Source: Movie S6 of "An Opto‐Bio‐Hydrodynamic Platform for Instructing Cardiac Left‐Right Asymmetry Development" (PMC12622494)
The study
In zebrafish embryos, the authors use a 1064 nm laser to manipulate cilia in the left-right organizer (Kupffer's vesicle), and ask how cilia motion and the flow there relate to the side on which the heart develops. To slow the cilia, embryos are incubated in 1% methylcellulose from 9 h post-fertilization for 4 h.

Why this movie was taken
It shows examples of heart position, which the paper classes as leftward, middle or rightward jogging. Green is EGFP, apparently from the cardiac-specific cmlc2:EGFP line, so it marks the heart. The file opens with a title card, "Fluorescent observation of different cardiac jogging directions". The text cites it when describing methylcellulose-treated embryos; which clips are treated, untreated or laser-exposed is not stated. Hearts were scored at 5 days post-fertilization, probably the stage here. Viewing side, frame interval, playback speed and scale are not given, so image left may not be the embryo's left.

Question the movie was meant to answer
How is the heart placed and shaped in each embryo shown, and does this differ between embryos?

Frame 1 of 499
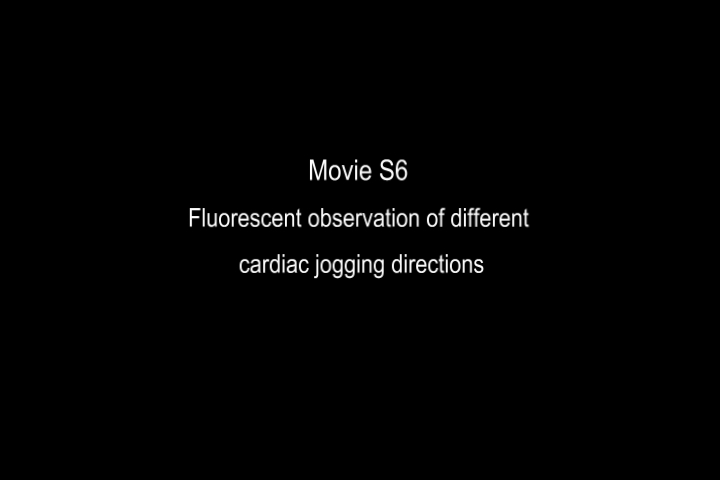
The zebrafish embryo sets its left-right axis in Kupffer's vesicle, a small fluid-filled sac whose lining cells each carry a motile cilium. From other work, these tilted, rotating cilia drive a net counterclockwise flow (viewed dorsally), which lining cells sense by a mechanism still debated. The flow represses *dand5* mainly on the left, freeing the Nodal ligand Southpaw to spread through the left lateral plate mesoderm. There, Nodal biases cardiomyocyte migration, so at about one day the heart cone jogs left; the tube then loops, placing ventricle and atrium side by side. Weak or disordered flow can leave Nodal bilateral, absent or reversed, and the heart then jogs left, stays midline or jogs right.

Methylcellulose should load the cilia and slow the flow while the vesicle is working, so heart position serves as a late readout of an event finished days earlier. EGFP, apparently driven by the *cmlc2* promoter, should mark the cardiomyocytes of both chambers. If these are 5-day larvae, the movie will show the settled outcome of jogging and looping rather than jogging itself.

No heart is visible yet: this frame is only the title card, so the position, shape and beating of each heart remain to be seen.

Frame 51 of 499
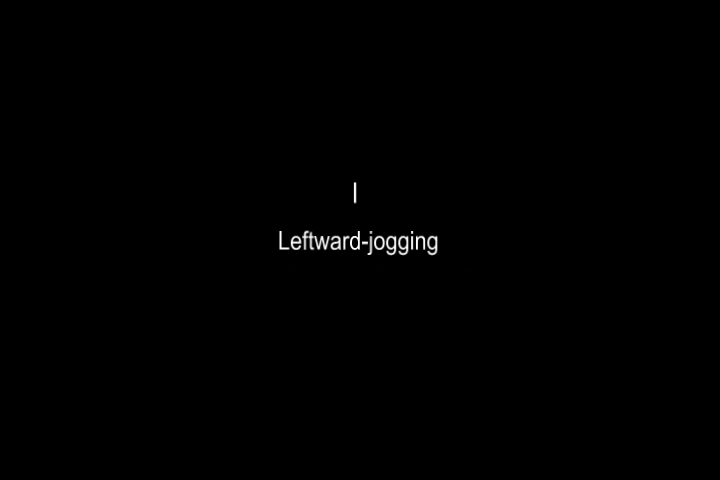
No heart is on screen yet. A section card announces the first class, leftward jogging, so this is the authors' label rather than anything the movie has shown so far.

Leftward is the usual zebrafish outcome and so the reference for the other classes. In other work, Nodal makes left-sided cardiomyocytes migrate faster than right-sided ones, so the flat cardiac disc rotates as it becomes a tube and its atrial end is carried left. Normal (dextral) looping then usually sets the ventricle to the right of the atrium, so in a 5-day larva the chamber arrangement may be easier to read than the original jog.

A left-jogged heart would not prove that flow was normal. Zebrafish studies suggest a subset of motile cilia can be enough, and an embryo with randomized Nodal can still go left by chance.

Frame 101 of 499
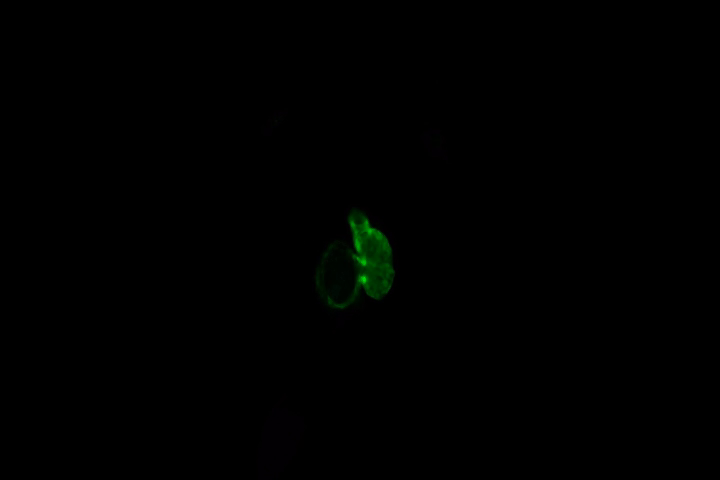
The labelled left-jogging heart has already become a looped, two-chambered pump, so this is the settled result of asymmetry, not the jog itself. EGFP marks a compact, mottled ventricle narrowing into its outflow end, beside a rounder atrium seen as a faint rim around a dark lumen. The atrial wall probably looks dimmer because it is thinner, though lower expression or a deeper position would also fit. The ventricle's mottling may reflect early trabeculae. Two bright points flank the junction between the chambers, probably atrioventricular canal myocardium cut on either side of the opening.

Taking the outflow as the head end, the atrium lies to the viewer's left. That matches a normal loop if we look from the dorsal side or the image is mirrored; in an unmirrored ventral view it would be reversed, so the authors' label supplies the handedness.

The wide atrium beside a compact ventricle could suggest atrial filling during ventricular contraction, but one frame cannot establish beat phase.

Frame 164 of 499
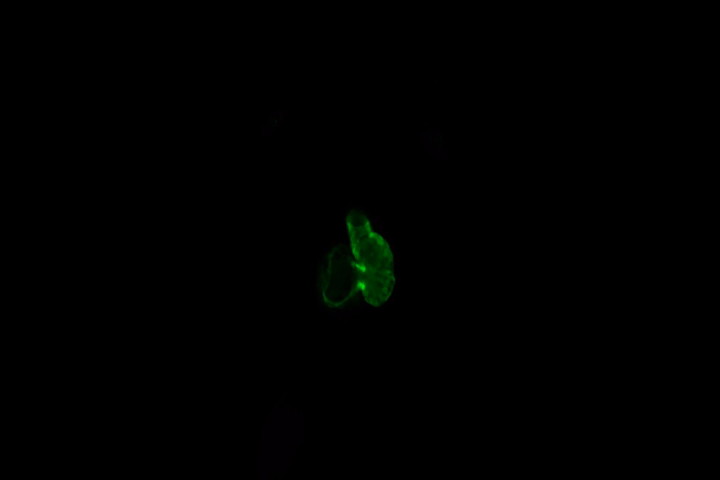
The heart beats steadily, completing about six cycles in this interval at one beat per ten frames or so; the opening still view is a held image rather than a pause. In each cycle the atrium squeezes from a wide, faint oval into a small ring, the canal patches part, and the ventricle lengthens within two or three frames. The ventricle had stayed short until that moment, while the atrium widened, so atrial contraction probably supplies most of the visible ventricular filling. Blood is unlabelled, so its flow is inferred.

The ventricle then shortens more slowly, over about five frames, with its outflow neck first wide and then narrowing, which fits ejection. By the current frame this phase has begun. The atrium is still narrow, but its wall has gone faint and folds inward, so it is probably relaxed and starting to refill rather than contracting. This order supports the earlier suggestion that the first view caught the ventricle contracted and the atrium filling.

In the lengthened ventricle, strands run inward from the outer wall, supporting the reading of its mottling as trabeculae. The atrium stays on the same side of the ventricle throughout, so beating reshapes the chambers without altering their settled left-right arrangement. Without a known frame rate, the regular rhythm cannot be turned into a heart rate.

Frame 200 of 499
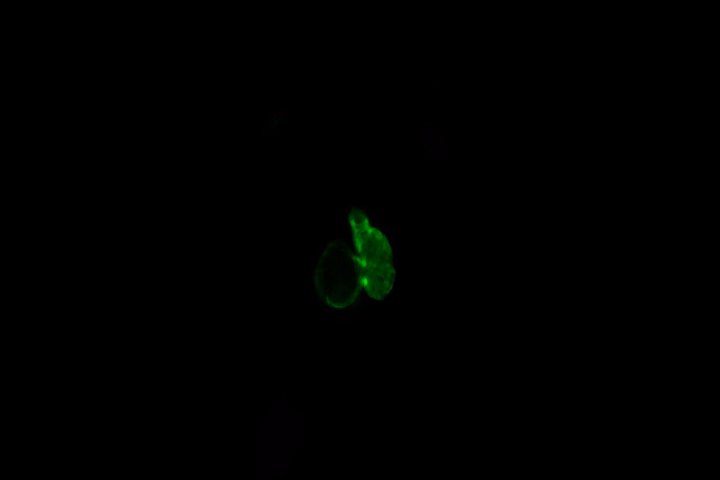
The heart keeps cycling between atrial emptying and refilling, with three more atrial squeezes at the same rhythm as before. At each squeeze the atrium becomes a small, nearly round ring, and the ventricle reaches its longest a moment later, with its lumen opened and the inward strands spread apart. By the current frame the balance has reversed: the atrium is again near its widest, while the ventricle is close to its shortest and its outflow neck narrow, as expected at the end of ventricular ejection, just before the next squeeze.

The atrial wall is more than twice as bright at the squeeze as when stretched, and looks thicker. That supports thinness as one reason for its dimness, without excluding low expression. The two patches of canal myocardium sit farthest apart early in the atrial squeeze and draw together again as the ventricle begins to shorten, probably because the canal widens for filling and narrows for ejection. The heart tilting through the optical plane could contribute, and the valve leaflets are not visible.

The chambers' side-by-side arrangement never changes, so the labelled leftward placement is stable through the beat.

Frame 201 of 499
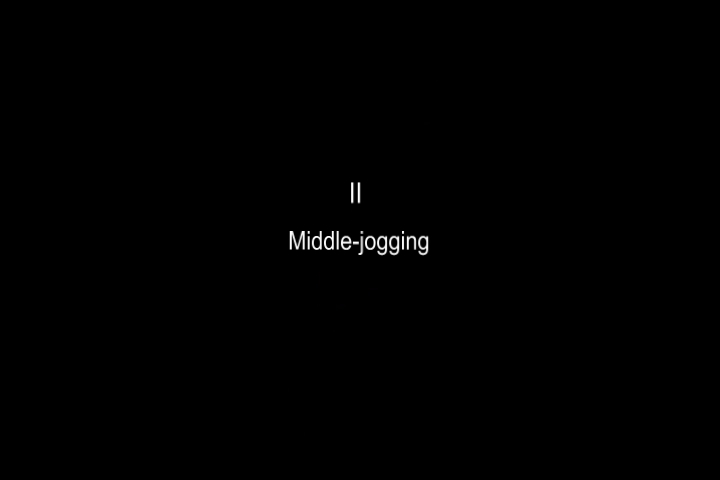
No heart is visible now; the card introduces the second class, middle jogging, so the leftward example is complete and the next embryo's class is again the authors' label.

A midline heart suggests that the left and right cardiomyocytes received little directional difference. From other work, this can happen when Nodal is absent, so both sides migrate slowly, or bilateral, so both migrate at matched speeds, faster than without Nodal but not clearly faster than normal (PMC12539208). Either way the cardiac disc rotates little and the tube extends along the midline. A later view of the heart could not tell these causes apart, or show whether cilia were slowed.

Looping is partly separate from jogging: *southpaw* mutant hearts mostly fail to jog, yet many still loop dextrally through an actomyosin-dependent process within the heart itself. The next heart could therefore have its chambers nearly in line, if looping is weak, or side by side much as in the first. Whether it beats as well is also still to be seen.

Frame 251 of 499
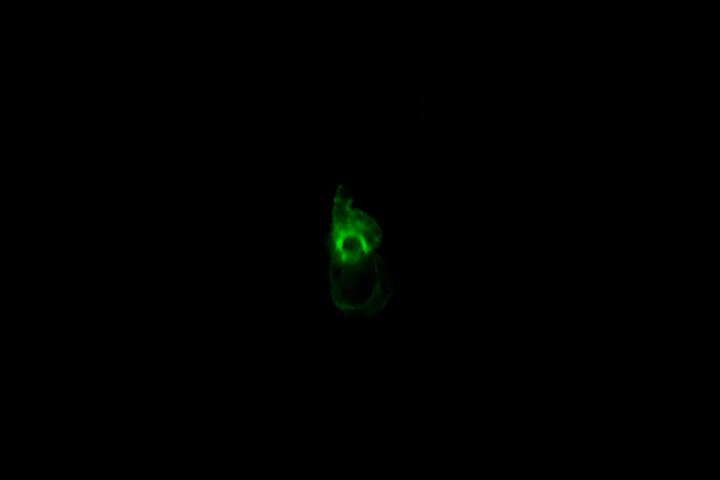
The heart labelled middle-jogging has its chambers nearly in line: the mottled ventricle, tapering headward into the outflow neck, sits directly in front of a large, thin-walled atrium, rather than beside it as in the first embryo. This fits the weakly looped arrangement anticipated for a heart with little left-right bias. The ventricle does bulge to one side, so some bending has probably occurred, and a tilted or partly side-on larva could also make the chambers overlap this way.

Between the chambers, strong EGFP forms an arch around a dark opening, probably atrioventricular canal myocardium seen more nearly end-on than the paired patches in the first heart. The atrium again has only a faint rim, with a second faint contour along one side that may be a fold or another depth of its wall.

Both chambers have formed, so altered placement has not prevented chamber formation. The wide atrium suggests filling, but this single view cannot show beating, nor whether Nodal was absent or bilateral.

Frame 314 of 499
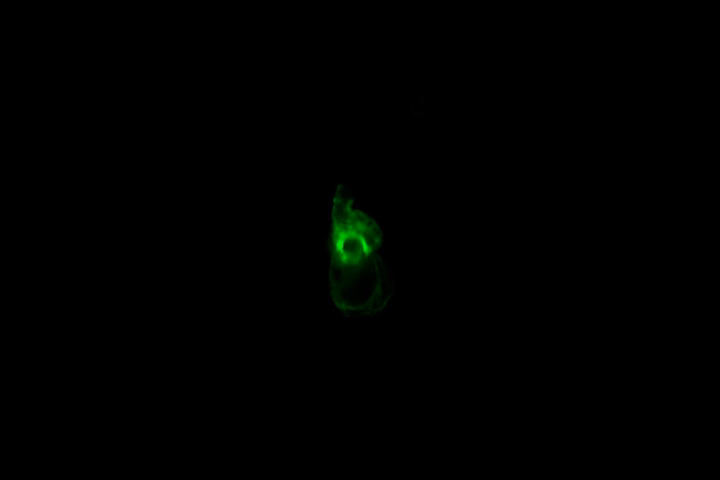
The middle-jogging heart is beating, with six atrial squeezes in this interval at a regular spacing of about ten to eleven frames. Each squeeze is brief: within about three frames the atrium tightens into a rounder ring whose wall becomes about twice as bright. It then widens again and stays wide for most of the cycle, as it is now.

With each squeeze the canal myocardium is drawn tailward and its arch stretches into two upright bands, while the ventricle lengthens and its EGFP thins. The far end of the atrium hardly moves, so the boundary between the chambers travels toward the atrium and back, somewhat like a piston. This fits atrial contraction filling a relaxed ventricle, which then contracts and pulls the canal headward again. Blood is unlabelled, so filling and ejection are inferred.

The wide phase supports the reading of the canal. Dimmer EGFP closes the arch on its atrial side, as expected for a ring of canal myocardium seen obliquely. The chambers remain nearly in line through every stroke, so beat phase does not explain the arrangement, though viewing tilt could still contribute. The labelled midline placement has not abolished coordinated beating.

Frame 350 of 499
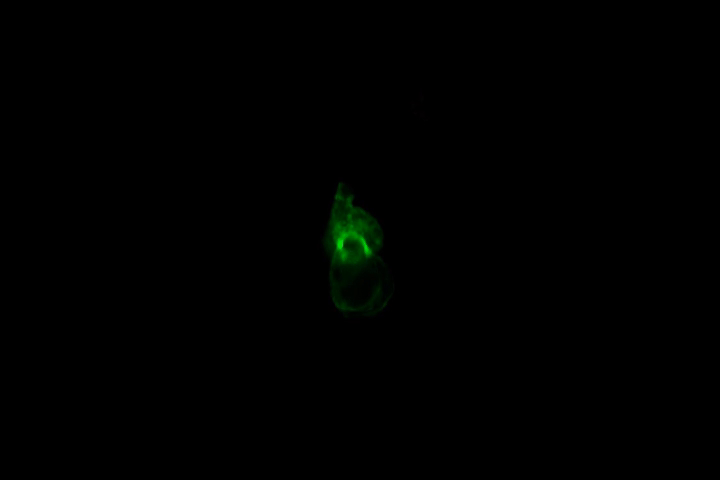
The middle-jogging heart keeps the same rhythm, with three more atrial squeezes, each followed by a return to the wide, faint form it has now. As before, the canal myocardium is drawn tailward at each squeeze, and the ventricle's EGFP thins into separate strands and spots around a darker lumen. When the canal moves back headward the ventricle shortens and its EGFP becomes denser, as expected when its wall contracts. The canal's tilt may still alter its apparent shape.

No beat is missed and the strokes look alike, so the labelled midline placement coexists with regular, coordinated atrial and ventricular activity. Pumping efficiency cannot be judged from one plane, and the rate stays unknown without a time scale.

The chambers stay nearly in line to the end of this clip, so the arrangement is settled. Whether Nodal was absent or bilateral in this embryo remains open.

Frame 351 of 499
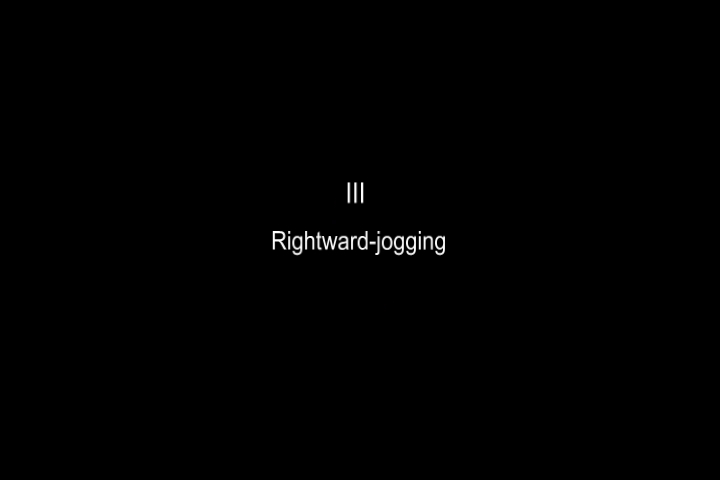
No heart is on screen now; the card introduces the third class, rightward jogging, so the middle example is complete and the next embryo's side again comes from the authors' label.

A rightward heart implies a directional difference that has been reversed rather than lost. In other work, right-sided Nodal makes right cardiomyocytes the faster migrators, so the cardiac disc rotates the opposite way, and looping is often, though not always, reversed too. This does not require backward flow in Kupffer's vesicle. Slowed cilia would more likely weaken the cue, leaving small or chance differences in *dand5* to decide which side activates Nodal first.

If the next heart is a true mirror image filmed from the same side as the first, its atrium should lie on the opposite side of the ventricle. A similar arrangement to the first would suggest a reversed jog with normal looping, or a different viewing side.

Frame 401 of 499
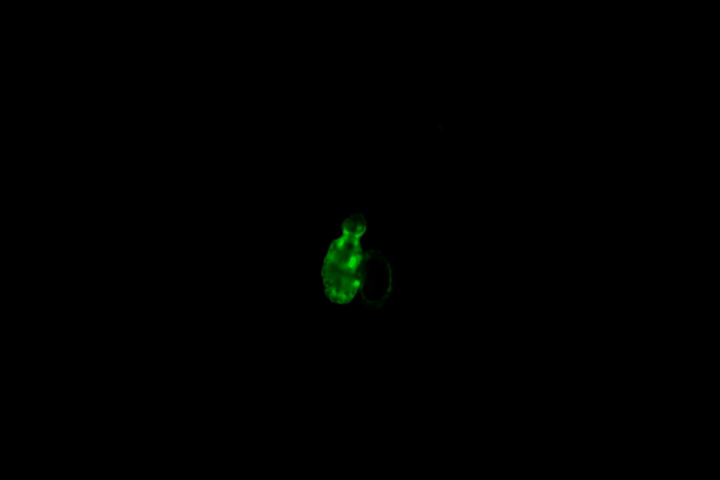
The heart labelled rightward-jogging is looped with its chambers side by side, but the arrangement is reversed from the first heart: with the outflow end as headward, the faint, thin-walled atrium now lies to the viewer's right of the mottled ventricle. If both larvae were filmed from the same side, this is the mirror arrangement predicted if looping was reversed along with the jog. A change of viewing side could also produce it, so the label still supplies the true handedness.

The rest of the pattern is familiar. Two strong EGFP patches sit on the atrium-facing side of the ventricle, probably canal myocardium on either side of the opening, so the inlet has switched sides together with the atrium. Beyond the narrow outflow neck, a dim rounded swelling is probably the bulbus arteriosus. Reversal has therefore not prevented chamber formation. The compact ventricle with dense EGFP beside a tall, wide atrium resembles the late-ejection phase of the first heart, but one view cannot show beating, and this outcome cannot reveal how the cilia behaved.

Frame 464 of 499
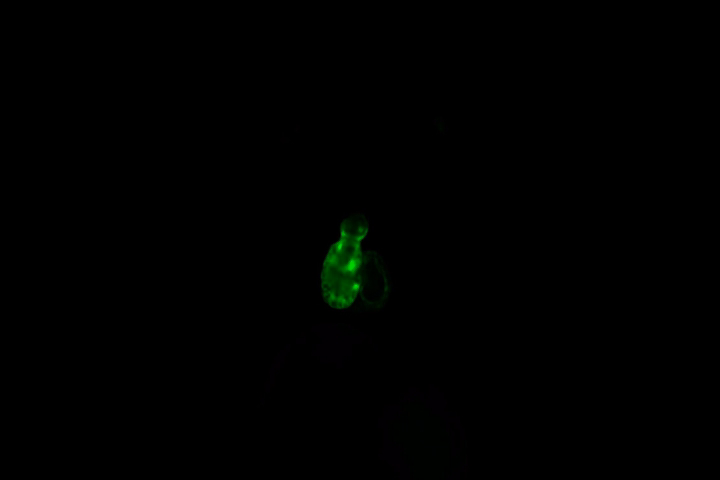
The right-jogging heart is beating, with about seven cycles at a regular spacing of nine frames and its chambers filling and emptying in opposition as in the other two. In each cycle the atrium goes from a tall, faint oval to a full, rounded form, then tightens into a small ring with a brighter wall while the ventricle lengthens, its lumen darkens and the canal patches move apart. As in the first heart, the ventricle stays short until the atrium squeezes, so atrial contraction probably does most of the visible filling.

After its fullest extent, the ventricle shortens again and its EGFP becomes denser. The swelling beyond the outflow neck expands as the ventricle reaches its longest and remains wider than during filling as shortening begins, as expected if an elastic bulbus arteriosus receives ejected blood. The atrium at first stays narrow, with its wall faint and folded inward, probably slack, and has begun to widen by the current frame, which falls early in ventricular shortening.

The atrium stays on the same side of the ventricle throughout. The reversed arrangement therefore coexists with coordinated, regular beating, though without a frame rate this gives no heart rate.

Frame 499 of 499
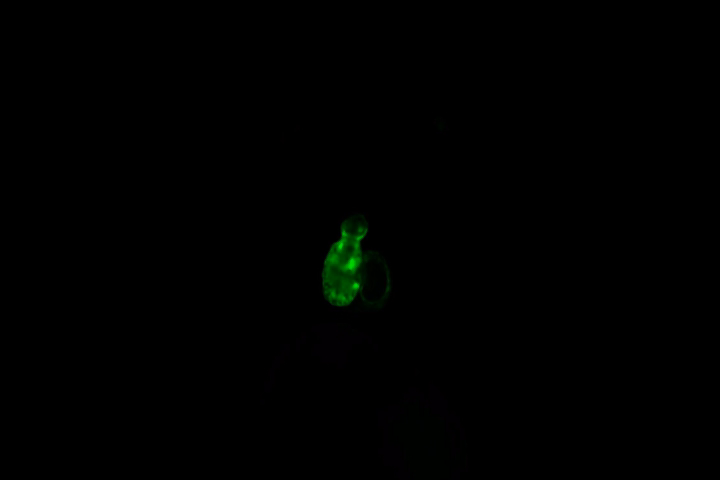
The right-jogging heart beats through about four more regular cycles, and its outflow responds in step. Just before each squeeze the atrium is large, round and sharp-walled beside a short ventricle, so a round atrium can be full as well as contracted; size and ventricular length tell the two apart. As the atrium tightens and the canal patches part, the ventricle begins to fill while the outflow neck is narrow and the presumed bulbus is at its smallest.

The bulbus then widens abruptly, from about 25 to 29 pixels, around the time the ventricle is longest, and the neck widens with it, probably as ejection begins. Both narrow progressively while the ventricle shortens. This fits an elastic reservoir that swells early in ejection and then recoils, though movement of the whole outflow through the focal plane could add to the change. In the current frame the ventricle is partway through shortening and the bulbus is narrowing.

Across the three embryos, the atrium lies on one side of the ventricle, nearly in line, or on the other side, and every heart beats with coordinated chambers. Placement therefore varies without abolishing chamber formation or beating, but these clips cannot tie any outcome to slowed cilia.

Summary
In zebrafish, cilia-driven flow in Kupffer's vesicle biases Nodal to the left. Nodal directs cardiomyocyte migration, so the heart tube jogs left and then loops. That is known from other work; this movie shows only the later, beating heart, marked by EGFP apparently from *cmlc2*. No time scale is given, so I cite frames.

The labelled leftward heart (101–200) has its atrium beside the ventricle. The labelled middle heart (251–350) has its chambers nearly in line, with the ventricle headward. The labelled rightward heart (401–499) is side by side again, with the atrium on the opposite side from the first.

All three beat regularly throughout, apart from a held image at 101–110. One beat takes about 10.3, 10.6 and 9.0 frames in the leftward, middle and rightward clips; rates cannot be compared unless the clips share a frame rate. The atrium squeezes first and the ventricle lengthens with it (119–121, 256–258, 413–415), consistent with atrial contraction filling the ventricle, though blood is unlabelled. The ventricle then shortens while the atrium refills. In the rightward heart, the presumed bulbus widens as the ventricle reaches its longest and narrows as it shortens. Chamber arrangement stays stable through each beat.

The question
Partly answered. Heart arrangement clearly differs between the three embryos: the atrium lies to the viewer's left of the ventricle (101–200, for example 164), nearly in line behind it (251–350), or to the viewer's right (401–499). All three hearts have two chambers, a narrowed outflow and a coordinated beat.

True handedness rests on the authors' labels, because viewing side is not given. Very faint paired marks, probably the eyes, flank the head ahead of the first and third hearts. They support the headward reading and a near-frontal view, but do not separate dorsal from ventral. A faint oval tailward of the heart, of unknown identity, lies on the atrium's side in both, as expected for either reversed organs or a changed viewing side. Only one head mark is visible in the middle embryo, so tilt could exaggerate its in-line form. The movie shows chamber arrangement after looping, not jogging itself. With one heart per class and no stated treatment, it cannot link placement to slowed cilia.

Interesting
Strong EGFP marks the presumed atrioventricular canal in all three hearts (164, 251, 499). This could reflect higher *cmlc2* promoter activity, or simply myocardium packed thickly or seen edge-on. I am fairly sure of the pattern, unsure of the cause. Volumetric imaging with a second myocardial reporter and *cmlc2* in situ hybridization would separate these.

The middle heart shows its canal as an arch or ring rather than paired patches (251–350), and each atrial squeeze draws it tailward while the atrium's far end hardly moves (256–258). Its canal may be turned relative to the chambers because looping was incomplete, which might alter inflow. I have low to moderate confidence, since tilt could explain it. Light-sheet imaging in a fixed body orientation, with labelled blood cells, would test both points.

The swelling beyond the rightward heart's outflow has an EGFP rim (499). The bulbus is mainly smooth muscle (PMC4735684), so this could be distal outflow myocardium, residual EGFP from myocardial precursors, or out-of-focus light. I am moderately sure of the rim, unsure of its identity. Co-labelling with *elnb* or DAF-2DA would test it, across several hearts of each class.

